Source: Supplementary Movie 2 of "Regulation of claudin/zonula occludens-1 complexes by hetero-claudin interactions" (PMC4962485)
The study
The authors isolate alveolar epithelial cells from rats fed alcohol or a control diet, culture them as type-I-like cell layers, and study their tight-junction proteins (claudins and the scaffold ZO-1) and barrier function.

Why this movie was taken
It is part of the description of "tight-junction spikes", claudin-containing, actin-associated projections perpendicular to the line of contact between two cells, known from earlier work on these cells. The cells come from alcohol-fed rats and were transduced with an adenovirus encoding claudin-18 tagged with YFP at its N terminus, then imaged after 48 h of expression. White signal is YFP-claudin-18; unlabelled parts of cells are dark. Single panel, confocal microscope, 37 °C, glass-bottom dish, one image every 30 s for about 20 min; the clock is printed in seconds. Scale bar 5 µm. The caption mentions an arrow marking labelled vesicles; it is not visible in the first and last frames checked.

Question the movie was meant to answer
How do claudin-18-labelled structures at and near the cell borders behave over time in living cells?

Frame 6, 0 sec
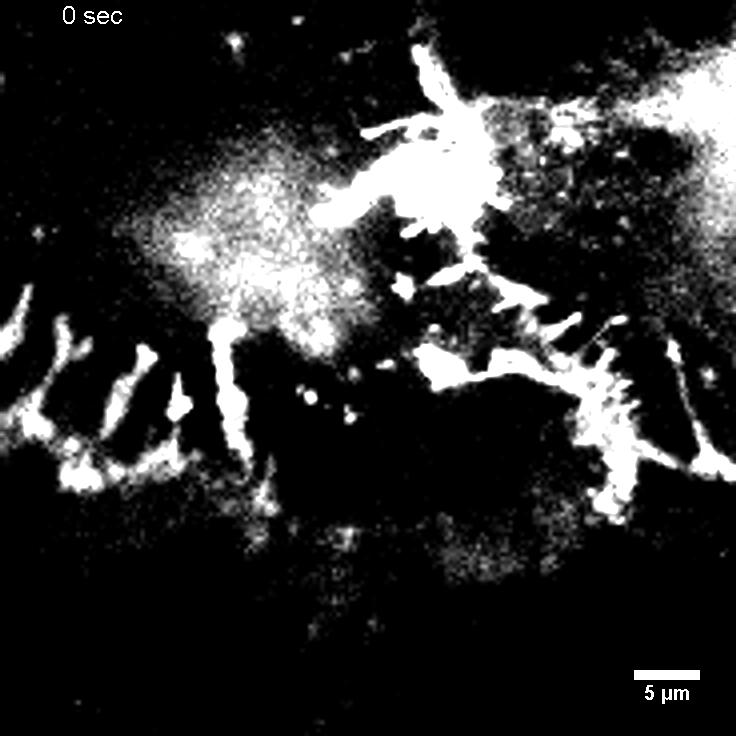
These type-I-like alveolar cells form a thin sheet that keeps fluid out of the airspace. At their borders, claudins, four-pass membrane proteins, normally pair across the gap between neighbours and polymerise into strands that control paracellular leak, while ZO-1 couples them to cortical actin. Claudin-18 is a major sealing claudin of this epithelium. YFP on its cytoplasmic N terminus leaves the C-terminal ZO-1-binding tail free, so the movie can follow where the protein sits and whether it is held at junctions, remodelled or carried off in vesicles.

At the start, claudin-18 does not form a smooth, continuous border. It lies along irregular, interrupted contacts that bristle with projections, several of them roughly 5-10 µm long and at a steep angle to the contact, as expected of tight-junction spikes. It also fills a broad plaque several micrometres across, where membranes may overlap or fold; saturation hides its internal structure. Separate puncta near the spikes are probably vesicles, though one frame cannot show whether they are budding, fusing or merely passing. The diffuse, grainy pool within a cell is probably newly made or internal claudin-18, or out-of-focus membrane. Overexpression could enlarge all these pools, and without a control-diet cell, none can be attributed to alcohol.

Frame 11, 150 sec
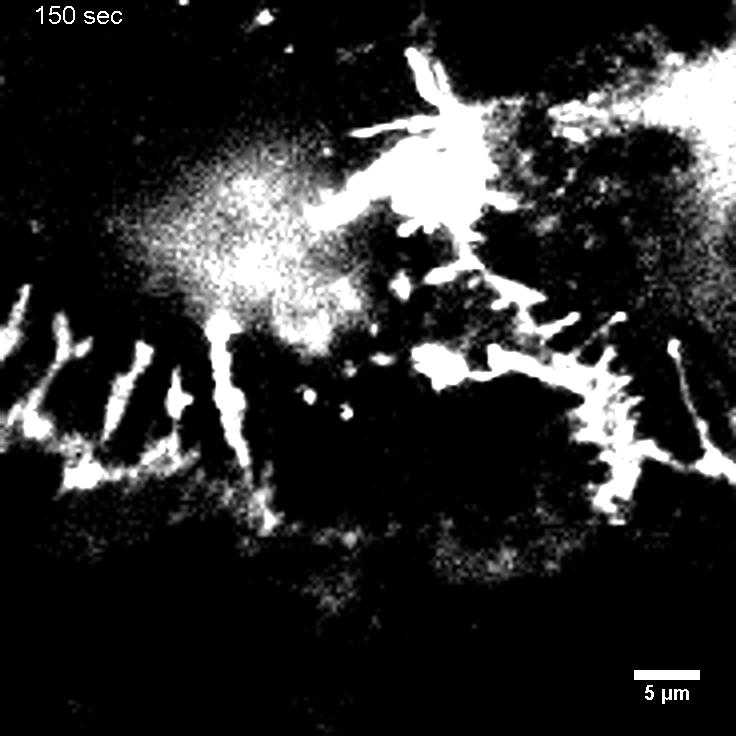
The cells hold claudin-18 in two pools that behave very differently. The junctional pool is stable: over 150 s the spikes along both borders keep their bases, spacing and angles, as would be expected if actin and scaffolds such as ZO-1 anchor polymerised claudin, though neither is labelled. Stable shape does not exclude molecular exchange within a spike. Remodelling is mostly at the edges of the plaque, where a couple of side projections lengthen by roughly 0.5-1 µm, too little to tell actin-driven growth from membrane sliding into focus.

The internal pool is restless. In the cell beside the plaque, fine puncta rearrange between successive frames without clearly becoming fewer, while the hazy claudin-18 around them falls to about half. The neighbouring cell's large diffuse pool stays equally bright, so the loss is local; claudin may be leaving this region, or a membrane sheet may be tilting out of the plane. A bright spot in that diffuse pool is gone by 60 s. This suggests vesicle traffic, probably along the cytoskeleton, although leaving the focal plane would look the same. Some larger puncta near the spikes barely move, so they may be tethered vesicles or small membrane-attached clusters. No budding or fusion is resolved.

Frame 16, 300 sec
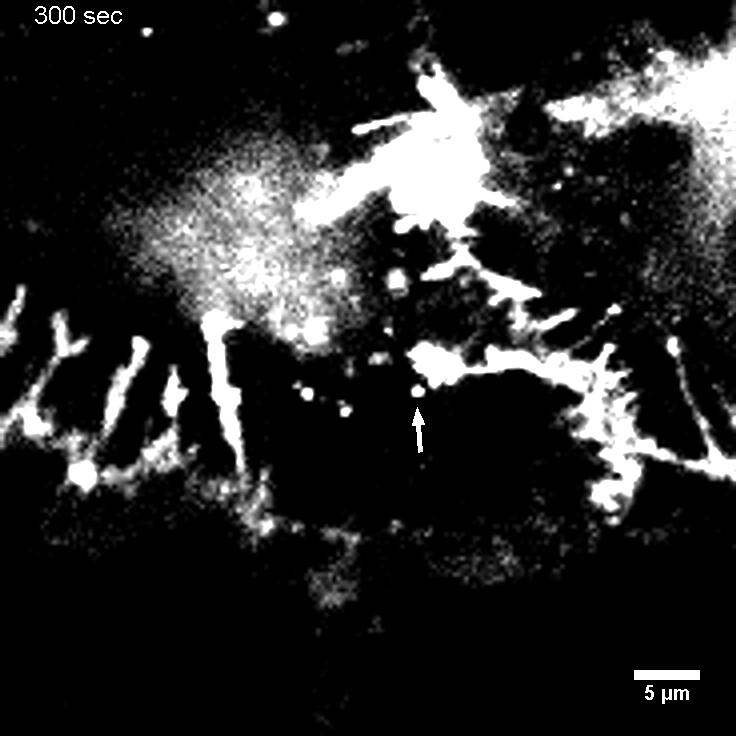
The cell beside the blunt-ended spike now has a claudin-18 vesicle close to that spike, marked by the arrow. It is a roughly 1 µm punctum about half a micrometre from the underside of the tip at 300 s that was not there at 270 s, when a punctum of the same size lay just under 1 µm from the tip's other side. It may have budded, but no neck or stretched membrane is seen. At least as likely, the earlier punctum travelled just over 3 µm around the tip, at roughly 0.1 µm/s, a plausible speed for cytoskeletal transport, or a vesicle entered focus. Spikes could therefore be sites where claudin is internalised or delivered; direction is still unknown.

Other puncta differ in mobility: one beside the diffuse pool shows at 210-240 s and is gone by 270 s, while the pair between the spikes barely moves and is probably tethered. In the cell beside the plaque the fine puncta now become fewer and the haze around them halves again, although the neighbouring diffuse pool hardly dims, so the local loss continues.

The spikes persist throughout. One prong of the plaque's upper projection shortens by about 2 µm after 270 s but leaves a faint outline at its old position, which favours tilting out of focus over retraction.

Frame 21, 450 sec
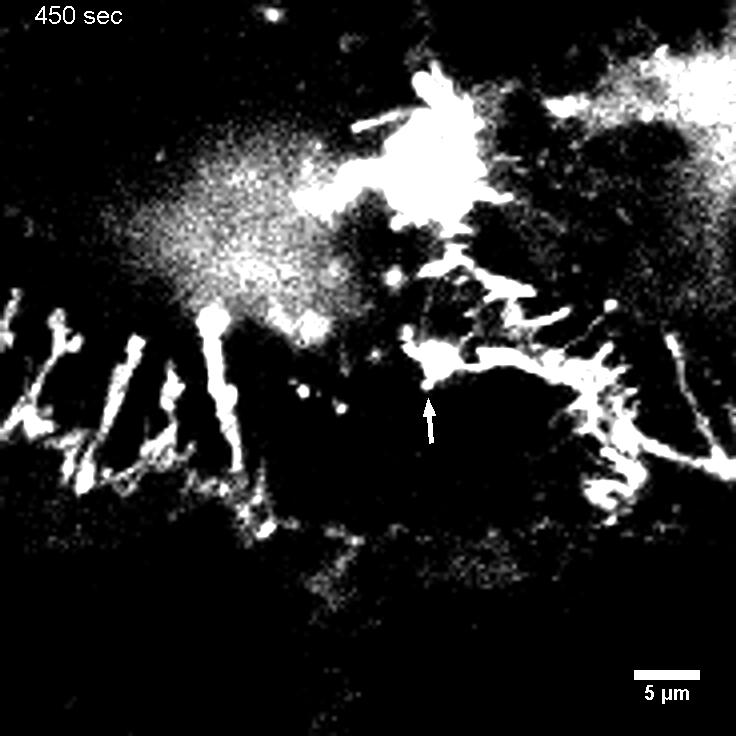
The claudin-18 vesicle beside the blunt-ended spike appears to move onto the spike, and the tip stays in contact with a knob through 450 s. The vesicle is separate at 300 s and closes to a narrow gap by 330 s at about 0.03 µm/s. From 360 s a knob is continuous with the tip, but it lies about 1.7 µm further along, where the tip already had a corner. If it is the same vesicle, it slid at about 0.05 µm/s; otherwise it merged where it was and the knob is the spike's own membrane. Contact favours docking or delivery, but full fusion is not shown: the knob persists at 450 s instead of spreading into the tip.

On the tip's other side a rounded bead about 1 µm across stands a hair's breadth away at 420 s and is joined by 450 s. This could be an early bud or membrane extension. It could also be an arrival, since a smaller punctum lay 1-2 µm from that side until 360 s and is gone by 390 s. The spike tip may therefore exchange claudin, in either direction.

The branched border begins to loosen: its nearly solid mass parts into strands around dark gaps by 450 s, while nearby puncta keep their brightness, so a focus change alone explains it poorly. The other spikes persist, and the pair of puncta between them remains nearly fixed, supporting tethering.

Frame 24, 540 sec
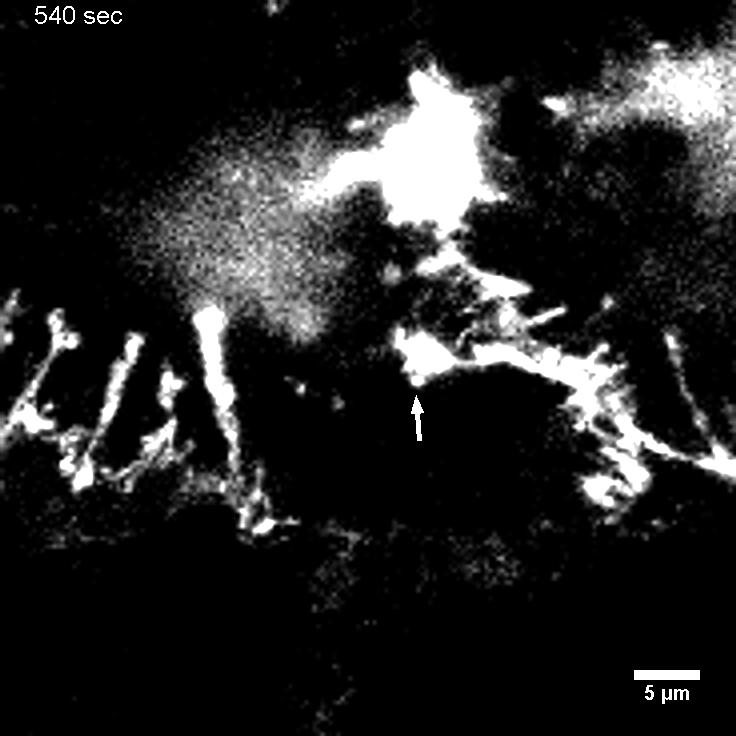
The claudin-18 vesicle at the blunt-ended spike separates again and then returns, so its contact with the tip is reversible. The tip tapers toward it at 480 s as a narrow gap opens. By 510 s it is a separate, rounded punctum roughly half a micrometre clear of the tip, and at 540 s it is touching again, nearer the tip's end. The bead on the tip's other side likewise stands apart at 480 s and rejoins by 540 s. The taper suggests membrane or a cytoskeletal link pulled taut, with a tether too faint to see holding the vesicle nearby. Budding followed by re-docking fits; so does a bead on a thin neck that never breaks. Neither delivery nor net internalisation is established.

The spikes hold their positions. The paired puncta, the larger punctum near the diffuse pool, the diffuse pool itself and the plaque's side projection all dim together, so focus drift or bleaching is likelier than coordinated claudin loss.

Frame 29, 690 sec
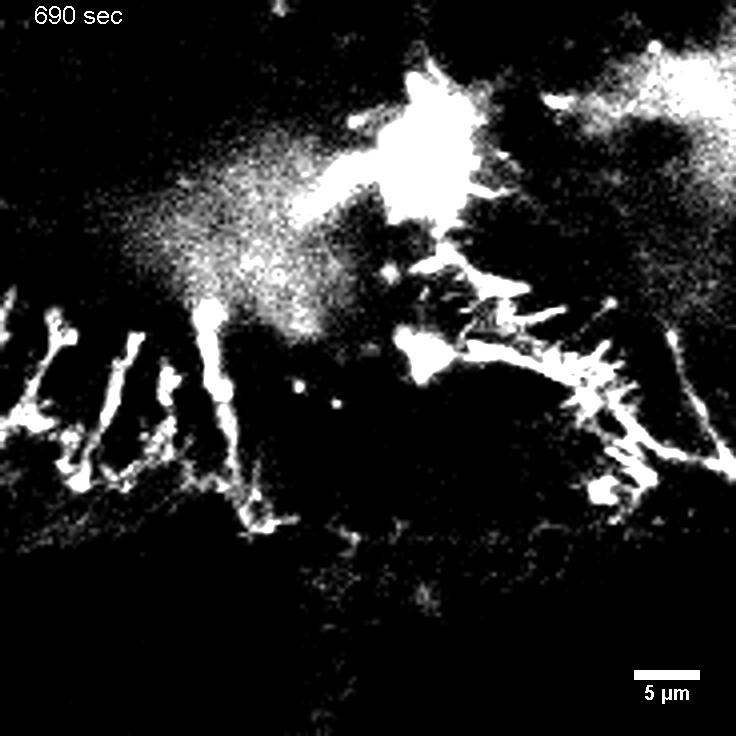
The claudin-18 vesicle at the blunt-ended spike has now been taken into the tip's outline, and no comparable vesicle comes away again in this interval. It is still a knob at 540 s and merges into a smoother end by 570-600 s; the tip then stays uneven through 690 s, and the bead on the other side becomes part of a broader lobe. Fusion, returning claudin-18 to the spike membrane, is now more plausible, but a corner remains where the vesicle sat, so close docking or a collapsed membrane extension would look the same.

The paired puncta, the diffuse pool, the punctum near it and the plaque's side projection recover together. Their earlier dimming was therefore mostly focus drift, with some bleaching possible because the recovery is partial. The fine puncta in the cell beside the plaque do not return; their decline began before the focus shift, so real clearance from this plane is likelier there.

Above the branched border, a bright bead again shows the thin stalk that has joined it to the contact since the start, so this apparent punctum is a projection's tip, not a free vesicle. The branched border keeps opening into strands. The large spikes stay put, consistent with stable anchoring while small claudin-18 structures interact with their ends.

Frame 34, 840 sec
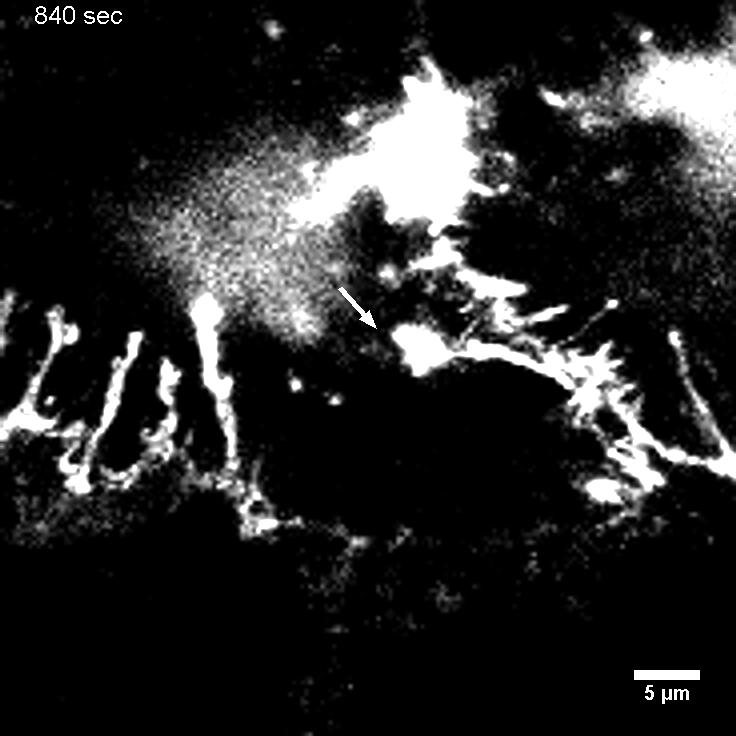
The claudin-18 vesicle is not seen to come off the blunt-ended spike again as a comparable body, but the tip has not settled. At 810 s a small punctum, about 0.4 µm across, lies half a micrometre from its side and the end juts out as a short prong; by 840 s both are gone and the end is more compact. Membrane that has fused and relaxed into the spike would look like this, but so would retraction of a small extension or a slight focus change, so fusion gains little. The arrow marks this tip again at 840 s, but no detached vesicle is resolved there, so it shows no new release.

On the plaque's flank, two side projections curve toward each other and by 750-840 s outline a ring about 3 µm across. They may have joined into a loop of claudin-rich membrane, or be the rim of a fold whose ends have come into the same plane.

The branched border opens further, leaving one patch nearly detached. The large spikes keep their bases and the paired puncta their places, so anchoring has held for 14 min. The neighbouring cell's large diffuse pool does not brighten. A faint haze just across the lower border does, by about half, more probably from focus or membrane spreading than from rapid synthesis.

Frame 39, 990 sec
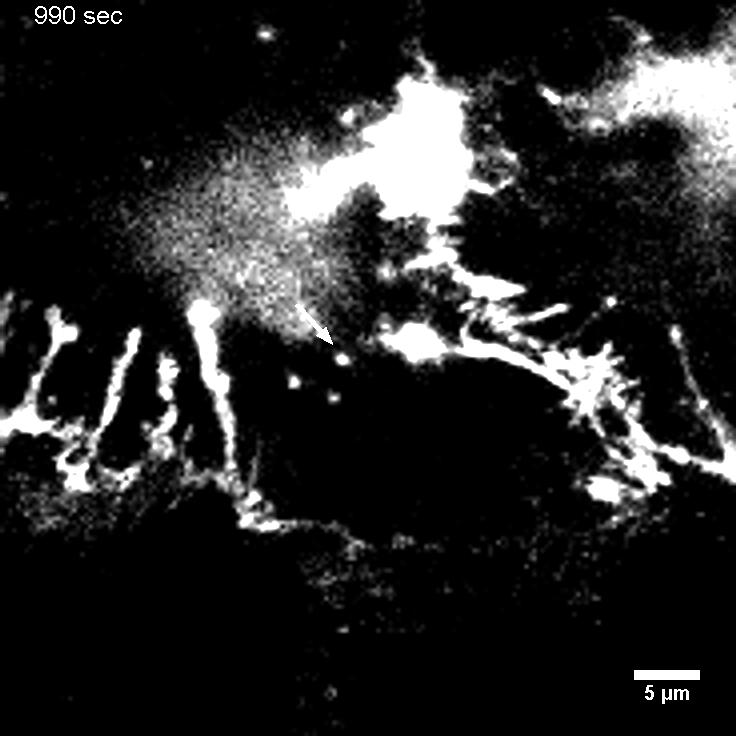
The blunt-ended spike appears to release a claudin-18 vesicle into the cell, the clearest budding-like sequence so far. Its end draws out by nearly 2 µm from 870 s, uneven at first, and by 960 s forms a finger with a beaded end. At 990 s a compact punctum about 0.9 µm across, marked by the arrow, lies about 3 µm beyond a shortened tip. The stretching takes about 1.5 min; detachment and a move of nearly 3 µm, roughly 0.1 µm/s, fit within 30 s. Actin or a cytoskeletal motor probably pulls the membrane out before scission, and the remaining tip recoils. In cultured kidney epithelium, claudin can be internalised from both paired membranes together (PMC5557494); one label cannot show that here.

The cut itself is not seen. The new punctum also appears almost exactly where a faint, nearly stationary one had been, brighter before the earlier focus shift, so that resident vesicle may have brightened or re-entered focus instead. The unchanged paired puncta argue against a field-wide focus change. A second bead beside the tip stands apart at 870 s and 960 s and touches between, so contact here is still reversible. The compact tip at 840 s was therefore not a settled endpoint and does not establish fusion. The paired puncta and large spikes stay put, so the change is local to this tip.

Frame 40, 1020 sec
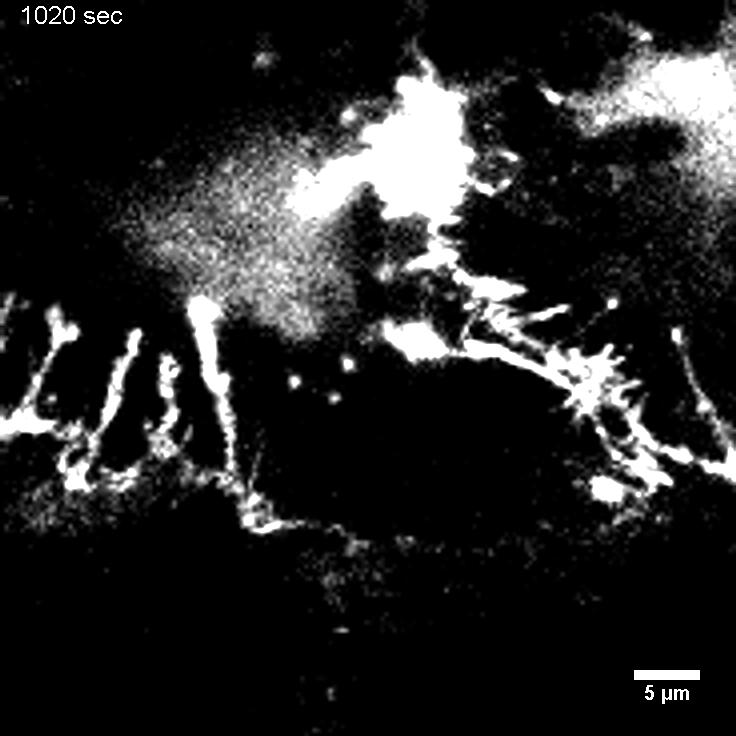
The vesicle that appeared to leave the blunt-ended spike remains free inside the cell and has slowed. It shifts only about 0.6 µm in 30 s (0.02 µm/s), against the roughly 0.1 µm/s inferred for its departure, and stays about 3 µm from the tip. Its persistence as a compact, bright punctum makes a passing focus artefact less likely. Its own movement, while the pair beside it is fixed to within about 0.1 µm, also fits a mobile vesicle better than the stationary punctum that had been there, although its origin by scission is still inferred. It may have paused on a cytoskeletal track or become caught in cortical actin. The pair beside it does not move, so this part of the cell may hold vesicles in place.

At the spike, the beaded outer end is now drawn into a compact tip, consistent with recoil. The neck behind the bulbous end is thin, about 0.3 µm across, but it was as thin at 900 s and recovered by 930 s. This therefore looks like a fluctuation or focus change and is weak evidence for a larger pinch-off; the bulb is still joined. The large spikes stay anchored.

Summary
These alveolar cells hold claudin-18 in stable junctional structures and a mobile internal pool. Normally, claudin strands restrict leak between neighbours, while ZO-1 couples them to cortical actin. From 0 to 1020 s, most large spikes persist, shifting slowly with their surroundings, so strands and a cytoskeletal scaffold probably hold them. Several puncta beside them keep their places and are probably tethered. Other parts do change: the branched border opens into strands, and the fine puncta and haze in the cell beside the plaque fade from the start and do not return.

Activity is greatest at one blunt-ended spike. A vesicle-like punctum lies half a micrometre from its tip at 300 s, appears to touch by 360 s, separates at 480-510 s, touches again at 540 s and is absorbed into the outline by 570-600 s. The tip remains uneven, is compact at 840 s, draws out from 870 s, forms a beaded finger by 960 s and has a separate punctum beyond it at 990 s. That punctum is still free at 1020 s. Membrane pulling by actin or motors, then scission and recoil, would explain this, but none was seen directly, and a faint vesicle already lay where the punctum appeared. Focus drift accounts for most of the shared dimming at 480-540 s and the partial recovery after it.

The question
Claudin-18 stays in long-lived spikes whose overall architecture persists for 17 min, while small structures at a spike end contact, leave and apparently bud within a minute or two. The movie answers the question partly. Frames from 0 to 1020 s clearly show spike persistence; 300-600 s show reversible contact and then absorption; 870-1020 s give the best evidence for release. The companion movie of claudin-5 in the same cell type shows a similar pattern: spikes persist, one punctum joins a spike within about 3 min, and later a spike lengthens and a punctum stands beyond it. Spikes may therefore be sites of claudin exchange, in line with the continuous recycling of claudin-1 and claudin-2 known in kidney epithelium (PMC3291620). Unresolved are scission, fusion, net direction, whether puncta are closed vesicles, and molecular turnover within spikes, given 30 s sampling, focus drift and saturated signal. With overexpression and no control-diet cell, alcohol's role cannot be judged.

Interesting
1. The row of spikes along the lower border points mainly toward the same neighbour. This could mean one cell pushes or pulls membrane into the other. The orientation is clear here and equally one-sided in the claudin-5 movie; the cause is a guess. Mixing cells carrying differently tagged claudin-18, with an actin label, would show whose membrane and actin are involved.

2. The branched border, a nearly solid mass at 0 s, shows dark gaps by 450 s, before the main focus shift, and keeps opening to the end, when gaps within its outline have grown about threefold; one patch is nearly detached by 750-840 s. On the plaque's flank, two projections come to outline a ring about 3 µm across. The junction may be remodelling, or folded membrane may be changing focus. Confidence in progressive opening is moderate to high, in its cause low. Fast z-stacks with ZO-1 and a membrane dye would decide.

3. The paired puncta drift about 1.8 µm with the nearby spikes while keeping their spacing, whereas the base of the far spike moves about 1.5 µm to the opposite side. Uniform stage drift cannot explain both, so the sheet may be deforming, carrying tethered vesicles in the cortex. Confidence is moderate. Substrate fiducials would separate drift from deformation; actin or microtubule disruption would test tethering.

